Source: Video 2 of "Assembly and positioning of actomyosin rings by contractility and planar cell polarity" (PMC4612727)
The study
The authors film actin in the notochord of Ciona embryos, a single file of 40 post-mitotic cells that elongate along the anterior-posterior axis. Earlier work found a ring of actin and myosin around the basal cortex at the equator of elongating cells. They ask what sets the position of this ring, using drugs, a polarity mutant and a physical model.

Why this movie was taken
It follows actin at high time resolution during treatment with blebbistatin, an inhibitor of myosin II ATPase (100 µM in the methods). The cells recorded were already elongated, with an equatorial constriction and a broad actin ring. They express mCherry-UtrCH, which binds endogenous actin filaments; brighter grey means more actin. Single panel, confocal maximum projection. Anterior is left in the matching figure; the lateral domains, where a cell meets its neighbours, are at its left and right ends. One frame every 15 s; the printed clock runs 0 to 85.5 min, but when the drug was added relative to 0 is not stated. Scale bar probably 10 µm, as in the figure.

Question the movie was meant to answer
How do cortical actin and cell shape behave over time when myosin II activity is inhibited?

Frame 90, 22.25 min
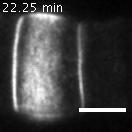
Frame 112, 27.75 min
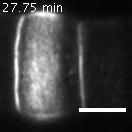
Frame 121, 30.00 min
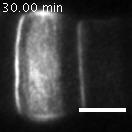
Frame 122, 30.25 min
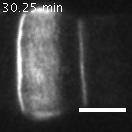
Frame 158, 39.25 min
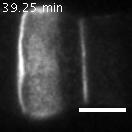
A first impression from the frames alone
Transient actin clusters keep returning to about the same circumferential address. Seen: the notes record clusters as separate events (about 21-23, 28-32, 47-48, 56-58, 60-70 min). Compared across the sheets, most form on the same side of the girth at a similar height, and the late dense spot on the anterior domain (about 72-80 min) lies at that height too. The network between events disperses to a fine mesh, so this is not one long-lived aggregate. Inference: a persistent local cue (dorsoventral signal, nearby neighbouring tissue, membrane or Rho/formin hot spot, nucleus or vacuole pressing the cortex) could seed repeated assembly. A pulsing excitable network with no fixed site should place clusters more randomly. The region may also simply be the part of the cylinder closest to the objective.

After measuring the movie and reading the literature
Actin patches near mid-cell, no proven fixed site
In one drug-treated sea-squirt notochord cell, actin brightens a few times on the same side of the visible face, but the spot wanders by almost 4 micrometres, some "separate" events are one long one, and one cell seen from one side cannot show a fixed site.

The decisive test, position around the girth corrected for depth and roll in several oriented embryos, cannot be run on these maximum projections. What follows concerns one cell, with four others for comparison.

The film shows a ring of actin around a Ciona notochord cell sliding anteriorly as myosin II is inhibited. The first reader proposed that clusters return to one address because of a local cue.

The clusters are seen. The band brightens locally by 9-31% and partly disperses between maxima, for example at about 52 min. The single address is not established. Seven of seven of the reader's windows peak on one side of the midline, but between 1.4 and 5.2 µm from it, and the first event lies apart. At a fixed threshold there are two events, not five, and "56-58" and "60-70" min are one. In unselected ten-minute blocks three of nine peak in the proposed sector and none in the mirror sector.

Some measurements go against a plain dismissal. Uniform placement is rejected (p=0.03), and the lower sector is brighter in eight of nine blocks, though five or six if the midline, partly hidden by the clock, is slightly wrong. In all five cells more frames peak just below the midline than just above it.

No fixed site appears in four of four other treated cells. Viewing bias may contribute: the centre outshines the flanks throughout the measured part of both Video 4 cells, and these neighbours share their profile (r=0.88). But the right Video 3 cell shows the opposite in nine of nine blocks, and asymmetry is not significantly shared between neighbours. So neither a common optical pattern nor a common tissue cue is demonstrated.

The account I favour, at about 65%, is slow unevenness: with filament flow reduced and most actin recovering over 7.8 min under the drug, few and long-lived patches are expected, and a run on one side of one cell needs no special cue. This mechanism is inferred. The nucleus is unlikely, being posterior, but was not imaged here.

The source paper does not report girth position. Its plots run along the body axis and its model assumes rotational symmetry, although Figure 2-supplement 2 shows unremarked uneven rings. Sea urchin ring clusters that form without myosin II contraction (PMC11467475) are the nearest outside parallel. My searches found no report of a fixed site. What is left as new is a one-sided bias in one cell.

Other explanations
1. Viewing bias (near face best seen, uneven overlying tissue or illumination), about 20%. For: centre brighter than flanks in 9 of 9 blocks of this cell, 15 of 15 in each Video 4 cell and 7 of 9 in the left Video 3 cell; Video 4 neighbours share their profile (r=0.88 time-mean, 0.77 same-frame). Against: 0 of 9 in the right Video 3 cell; Video 3 neighbours share little (0.23, 0.38); main and Video 3 correlate negatively (-0.28, -0.12). Up-down asymmetry is not significantly shared by neighbours (r=0.54, p=0.22; r=0.09, p=0.47). A purely symmetric bias cannot give the one-sidedness, and the late posterior domain peaks at row 54, not 72-75.
2. Persistent local cue, about 8%. For: one-sidedness, late anterior spot at the same height. The shared Video 4 profile could also be a tissue-level cue. Against: drift of 3.8 µm, first event elsewhere, no shared site in 4 other cells.
3. Roll or drift carrying a single patch, about 5%. Vertical shift is mostly before frame 50; roll is not measurable in a projection.
4. Nucleus, about 2%. It sits posteriorly in Ciona (Figure 1B,C) and blebbistatin does not move it in C. savignyi (Figure 4B), whereas the clusters are anterior. Not imaged in this cell.

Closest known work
Nearest: PMC4612727 (source, opened): same movie and drug; slow flow, slow FRAP fraction, early actin patches fusing into a ring. It does not treat position around the girth. Left as new: only a one-sided brightness bias in 1 cell, not a fixed site.
PMC3913557 (opened, passages): equatorial ring, bidirectional flow, posterior nucleus in the same cells; no girth position in those passages.
PMC11467475 (opened, passages): sea urchin contractile-ring clusters form without myosin II contraction but do not align; dividing embryo, no fixed address.
PMC9678364 (opened, passages): actin networks cluster at low treadmilling or high myosin; different perturbation.
PMC2966392 (dorsoventral asymmetry of notochord plate) and PMC9206115 (excitable Rho/actin circuit): abstract openings only, not opened; neither is used as a test.

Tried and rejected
My first draft leaned on viewing bias from Video 4; remeasuring all cells with gradient edges showed the right Video 3 cell has no central bias (0 of 9 blocks), so that explanation was reduced. Shared asymmetry between neighbouring cells was tested and is not significant; r=0.91 in Video 3 appears only after dropping the last block, a post hoc choice, so not relied on. Whether Videos 2 and 3 show the same cell: texture matching gave inconsistent offsets and values down to 0.06, against 0.72-0.83 for the main movie two frames apart, so treated as different cells. The rotation test is also significant in Videos 3 and 4, driven by edge or centre brightness, so it is not specific. Absolute u in Video 3 is approximate because the upper limb is bright and near the clock. Video 4 was measured only in its first 62 of 82 frames, before the cells distort.

